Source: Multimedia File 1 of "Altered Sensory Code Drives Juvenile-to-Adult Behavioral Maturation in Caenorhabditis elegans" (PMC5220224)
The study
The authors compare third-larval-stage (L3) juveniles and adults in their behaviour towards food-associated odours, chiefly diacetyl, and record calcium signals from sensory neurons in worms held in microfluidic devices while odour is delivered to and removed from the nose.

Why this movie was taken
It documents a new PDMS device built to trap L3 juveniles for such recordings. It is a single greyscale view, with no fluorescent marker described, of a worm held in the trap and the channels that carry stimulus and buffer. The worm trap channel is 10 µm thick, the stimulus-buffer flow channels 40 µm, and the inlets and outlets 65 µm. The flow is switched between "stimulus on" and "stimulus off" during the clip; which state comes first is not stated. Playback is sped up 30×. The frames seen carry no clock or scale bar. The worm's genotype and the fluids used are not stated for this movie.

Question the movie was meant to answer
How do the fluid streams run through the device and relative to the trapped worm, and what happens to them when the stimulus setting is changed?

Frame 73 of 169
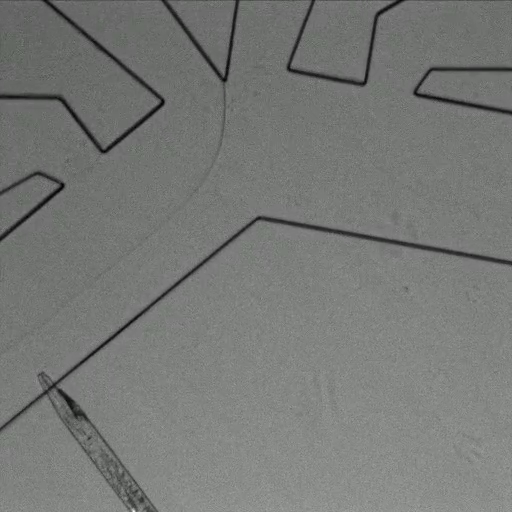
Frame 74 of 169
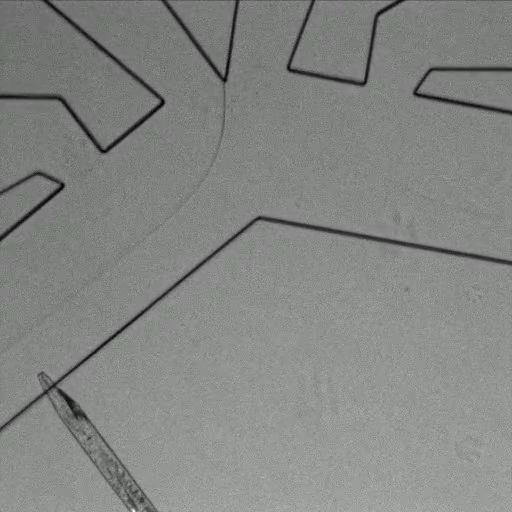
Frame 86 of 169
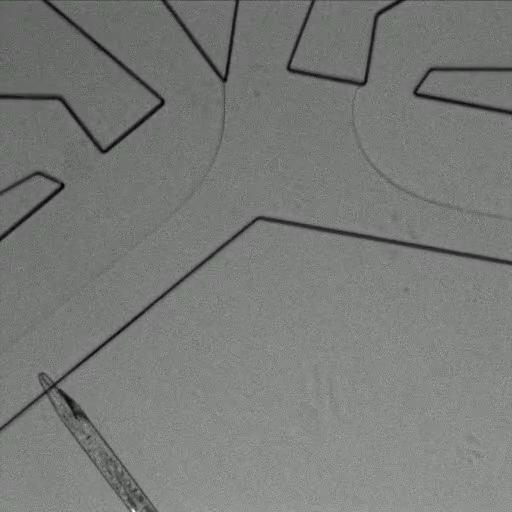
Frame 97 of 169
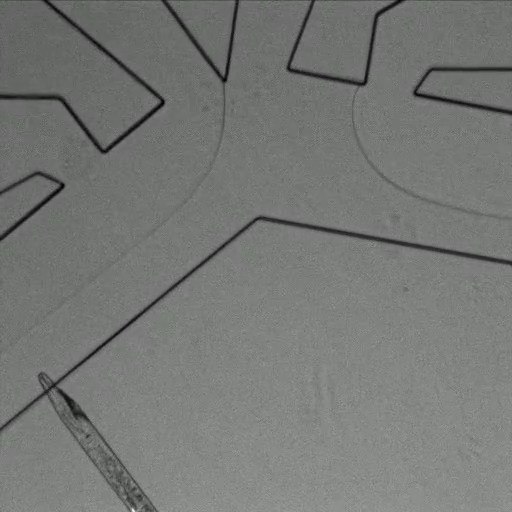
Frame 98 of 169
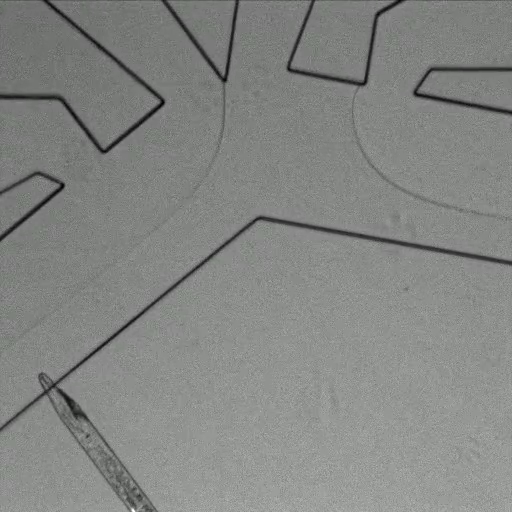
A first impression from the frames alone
The worm shortens slowly after the fluid switch: internal tissue slides forward while the nose does not advance. Seen: the trapped tissues hold still through the first flow state. After the boundary crosses the nose, the probable grinder and the tissue around it creep forward by almost half a body width, and the nose-to-grinder distance falls by about 13% (tracking in the notes). The trap walls stay fixed and the nose end draws back slightly. Inference: suction or a simple push along the trap should carry the nose outward too, unless the trap mouth grips the head. The pattern therefore leans towards shortening of the worm itself, by slow body-wall muscle contraction, osmotic water loss, or internal compression against a held head. A body-length response to the stimulus setting is not part of the device's stated purpose and could confound calcium imaging. One worm and one switch cannot prove cause.

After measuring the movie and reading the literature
Trapped worm's insides creep forward after fluid switch
In one trapped young worm, when the fluid at its nose was switched once, tissue inside the body crept forward by up to about half a body width while the nose tip stayed put, so the front of the head was squeezed; what caused this was not tested.

What cannot be tested comes first. This is one worm and one switch, with unnamed fluids, no switch back and no other movie, so cause is open.

The first reader's observation is confirmed in that worm. Tissue in the trap is still for 70 frames. The fluid boundary jumps across the nose at frames 71-72, and all seven landmarks fitted start creeping forward at about frame 72.5. The probable grinder is still in nine of nine time bins before and moves forward in eleven of eleven after. It ends 9.5 pixels, 0.45 of a trap width, further forward, while the nose edge retreats 0.9 pixels. Nose-to-grinder distance falls 13%. Device walls neither move nor blur.

The interpretation needs narrowing. The worm does not shorten evenly. The first 40 pixels, the exposed nose and the stretch inside the trap mouth, shrink 28%, while spacing from there to the grinder is constant (settings varied). From the grinder to 148 pixels there is no net shortening. That profile leans towards a push by the reader's own criterion. Against a simple push, the gut region is sheared: one side lags and stretches, and the other advances about 11 pixels and shortens locally by 3-4, more than the tracker's error on a synthetic shift. Tissue is therefore sliding and deforming inside the trap, not moving as a rigid rod. The nose interior darkens gradually from about frame 75; its outline shows no clear narrowing.

The second flow pattern matches the one labelled stimulus on in Figure 3B, which appears mirrored (inferred). A pressure change fits the timing, the slow steady creep and the absence of net strain. Water loss at the nose fits the darkening and the head-localised loss; visible fluid boundaries hint at fluids of different refractive index, unlike most such experiments, and hyperosmotic medium shrinks worms. Muscle contraction fits the one-sided strain and the nose retreat, but optogenetic contraction saturates within about 5 s. None is excluded.

The paper does not mention or plot the shift in the passages read or in Figures 3, 3-1, 4, 4-1 and 5-1. Movement of trapped worms on stimulation (PMC9958070) and osmotic shrinkage are known. What is left as new is one measured example of head-localised compression coinciding with a switch in an L3 trap. It suggests checking position in such recordings; it does not show that the published diacetyl recordings were affected.

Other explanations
1. Local water loss from the exposed nose drawing tissue forward, about 28%. FOR: nose darkens progressively from frame ~75, after rather than with the medium change; the main loss is at the exposed end; visible fluid boundaries imply a refractive-index difference (inference), while a chip protocol says stimulus usually cannot be told from buffer (PMC9958070); hyperosmotic medium shrinks worms (PMC10978802). AGAINST: fluids unstated; nose outline width inconclusive; does not itself explain the one-sided gut shear.
2. Muscle contraction or head withdrawal, about 20%. FOR: small nose retreat; onset at the state that matches stimulus on; one side of the gut region shortens while the other stretches. AGAINST: optogenetic body-wall contraction completes in ~5 s with ~3% area loss (PMC4731793), while this continues for 97 frames (~80 s if 2 s in clip = frame 71, inference); no twitching.
3. Uniform whole-body shrinkage, about 4%. AGAINST: net 76-148 px spacing unchanged.
4. Coincidental slip of the worm, about 6%. Only the closeness of onset to the switch speaks against it, n=1.
5. Focus, stage or tracker artefact, about 2%.

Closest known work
Nearest: PMC9958070 (passages opened), an olfactory-chip protocol that says sedated worms often still move in response to aversive stimuli. Same: movement in a trap on stimulus. Differs: tail exposed, no internal displacement measured. Left as new: head-localised compression measured at one switch in an L3 trap.
PMC10978802 (passages opened): 0.5 M NaCl and aldicarb both reduce body volume (about 2870 to 2457 and 2439 in its units); free adults, whole-body exposure.
PMC4731793 (passages opened): optogenetic contraction in microchannels, ~3% area loss within ~5 s; fast and saturating.
PMC5885276 (passages opened): larval traps; channel fit limits movement; no fluid switch at the nose.
PMC12633729 (passages opened): hyperosmotic stress lowers body volume within minutes.
PMC3314593 (passages opened): hypertonic water loss paralyses worms; no anatomical displacement.
PMC12637446 (search abstract only): head-fixed worm under chemical stimulation.

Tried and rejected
Stage drift and focus. Creep before the switch: absent in nine of nine bins. Tracker bias: synthetic shift recovered within 1.2 px; bootstrap and backward tracking agree. Patches at 52-62 px discarded: static dark wedge. Nose width: inconclusive. Boundary profiles to judge which fluid is optically denser: uninformative (a repeat in a check found a dark line at the right-hand boundary but its left-hand and first-state samples may include the wall). A rigid, strain-free shift behind the head, as worded in my first draft: withdrawn, since strip tracking shows opposite local strains. Uniform whole-body shortening: rejected.

